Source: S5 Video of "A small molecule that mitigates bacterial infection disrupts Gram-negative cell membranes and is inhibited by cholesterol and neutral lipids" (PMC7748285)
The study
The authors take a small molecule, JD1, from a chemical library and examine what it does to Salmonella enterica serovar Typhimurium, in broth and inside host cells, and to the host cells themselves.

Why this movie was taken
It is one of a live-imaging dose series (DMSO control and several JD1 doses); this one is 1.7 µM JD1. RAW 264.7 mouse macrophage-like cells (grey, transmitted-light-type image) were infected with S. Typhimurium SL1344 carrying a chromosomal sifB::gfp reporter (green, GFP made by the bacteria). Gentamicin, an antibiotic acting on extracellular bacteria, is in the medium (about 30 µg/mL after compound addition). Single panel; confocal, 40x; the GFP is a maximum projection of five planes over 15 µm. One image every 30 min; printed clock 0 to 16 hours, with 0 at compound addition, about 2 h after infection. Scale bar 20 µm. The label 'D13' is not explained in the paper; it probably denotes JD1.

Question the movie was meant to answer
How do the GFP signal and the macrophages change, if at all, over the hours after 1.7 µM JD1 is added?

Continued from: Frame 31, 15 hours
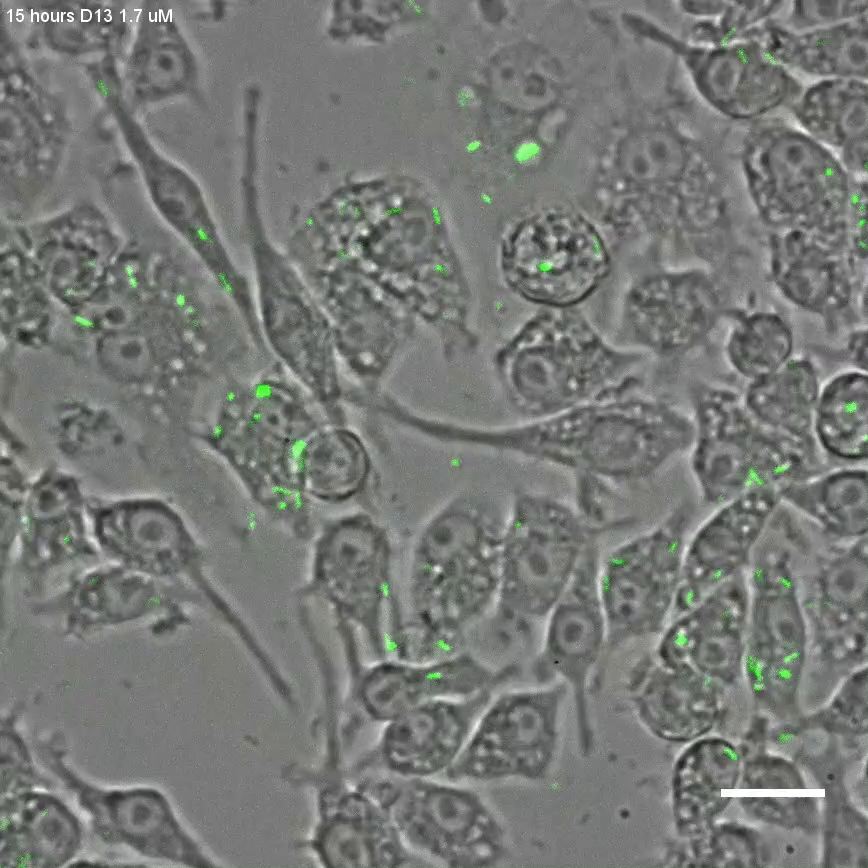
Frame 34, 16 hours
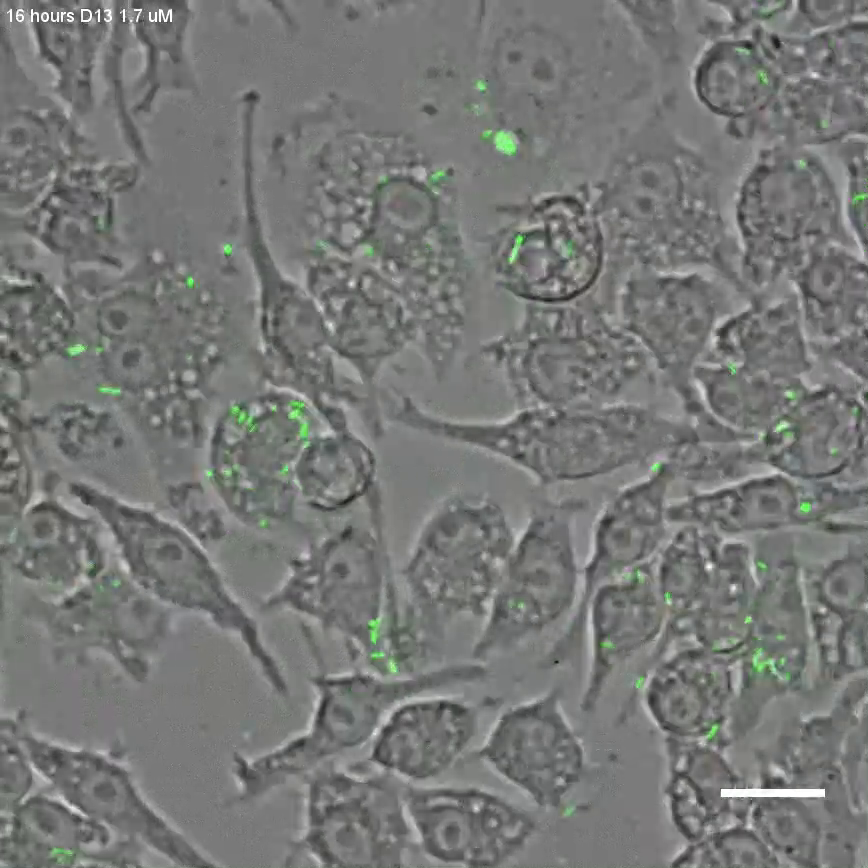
The infection ends the recording as it has run for hours: carried and repacked by mobile macrophages, without general growth. Its total *sifB::gfp* signal now lies about a quarter to a third below its 6–10 hour plateau, though still above the starting level. The infected daughter at upper left crawls out of view with its rods, so part of this loss is migration, not killing; bleaching or bacterial loss could supply the rest. The vacuolated macrophage left of centre rounds again, spreading its foci around the margin. Its smooth round neighbour has neither divided nor respread, weakening the mitosis reading.

The vacuolated infected cell below the one near the top stays round, but its many small vacuoles give way to a dark-rimmed inner body, then a larger clear area with a rod alongside. Vacuole fusion would fit, as would a nucleus coming into view; its survival is unresolved. The upper-centre cell flattens again, showing an intact nucleus amid many vacuoles, so vacuolation is still compatible with survival there.

Most hosts remain intact. In the DMSO control movie, bacteria fill many macrophages by this time and the signal is still climbing, so the restraint here is very probably an effect of JD1. Slow growth balanced by loss, stalled growth, or GFP persisting in nonviable bacteria could each explain the course.

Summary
*Salmonella* lives in vacuoles inside macrophages. From other work, acidity and nutrient scarcity there switch on SPI-2 genes such as *sifB*, so the GFP reports bacterial number and expression together. At 0 h, many macrophages hold a few small, faint foci. The total signal about doubles by 1 h and reaches roughly four times the start by 6 h, as a minority of hosts gain brighter clusters and distinct rods through replication, rising GFP per bacterium, or both. It then plateaus to about 10 h and slips by a quarter to a third by 16 h. No host fills with bacteria.

The hosts drive most other changes. They round, spread and crawl, repeatedly packing bacteria into clusters and unpacking them into rods. They also divide, with a probable mitosis by 2 h and others around 4–7 h and 9–10 h, and infected cells pass bacteria to one or both daughters. Clear vacuoles become prominent from about 10 h. One granular cell collapses within the first half hour, an infected cell probably dies by 2 h, the central infected cell probably loses its contents after 6 h, and another infected cell breaks up at 11–13 h. Most remain intact and the field becomes more crowded.

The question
After 1.7 µM JD1, *sifB::gfp* signal rises about fourfold, stops rising and declines slowly, while macrophages keep moving and dividing and widespread death is absent. In the DMSO movie, the signal is already about fourteenfold up at 5 h, some hosts are packed by 7–8 h, and at 16 h it is still climbing, ending about twenty times brighter than here although it started fainter. At 0.18 µM JD1 the signal plateaus near twelvefold with a few packed hosts; at 0.56 and 5 µM it rises six- to eightfold, peaks near 8 h and falls. JD1 therefore very probably restrains the infection. Other work reports that JD1 kills *Salmonella* in macrophages well below doses that disrupt host membranes (PMC8510524).

The movie cannot separate killing from stalled growth or reduced *sifB* expression. Stable GFP may outlast viability, bleaching could add to the late decline, cells cross the field's edge, and each dose is one field with a different starting load, measured on display images.

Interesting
1. Macrophages become vacuolated late, including some with little or no clear GFP (11 and 16 h). Similar vacuolation appears in the DMSO movie, so JD1 is not needed for it; infection, macropinocytosis or long culture may be. Test: compare uninfected cells with and without JD1, using fluorescent dextran and LAMP1 labelling.

2. Host division shares bacteria unevenly: one daughter pair both kept rods (6 h), while another left one daughter without clear signal (10 h). One infected host kept two nuclei from 4 h on, so division may sometimes fail. Confidence is fairly high for inheritance, lower for bacteria-free daughters and for failed division. Test: track lineages with nuclear and membrane markers, count bacteria in three dimensions, and block division.

3. A dying host may hand bacteria on. At 2–4 h the remains of an infected cell touch a neighbour and vanish as that neighbour goes from one focus to three, with about two and a half times the signal. Confidence is moderate, since uptake was unseen. Around the breakup at 11–13 h it is low, because the neighbour already held rods. Test: mix differently labelled hosts, add a caspase reporter, and block efferocytosis.

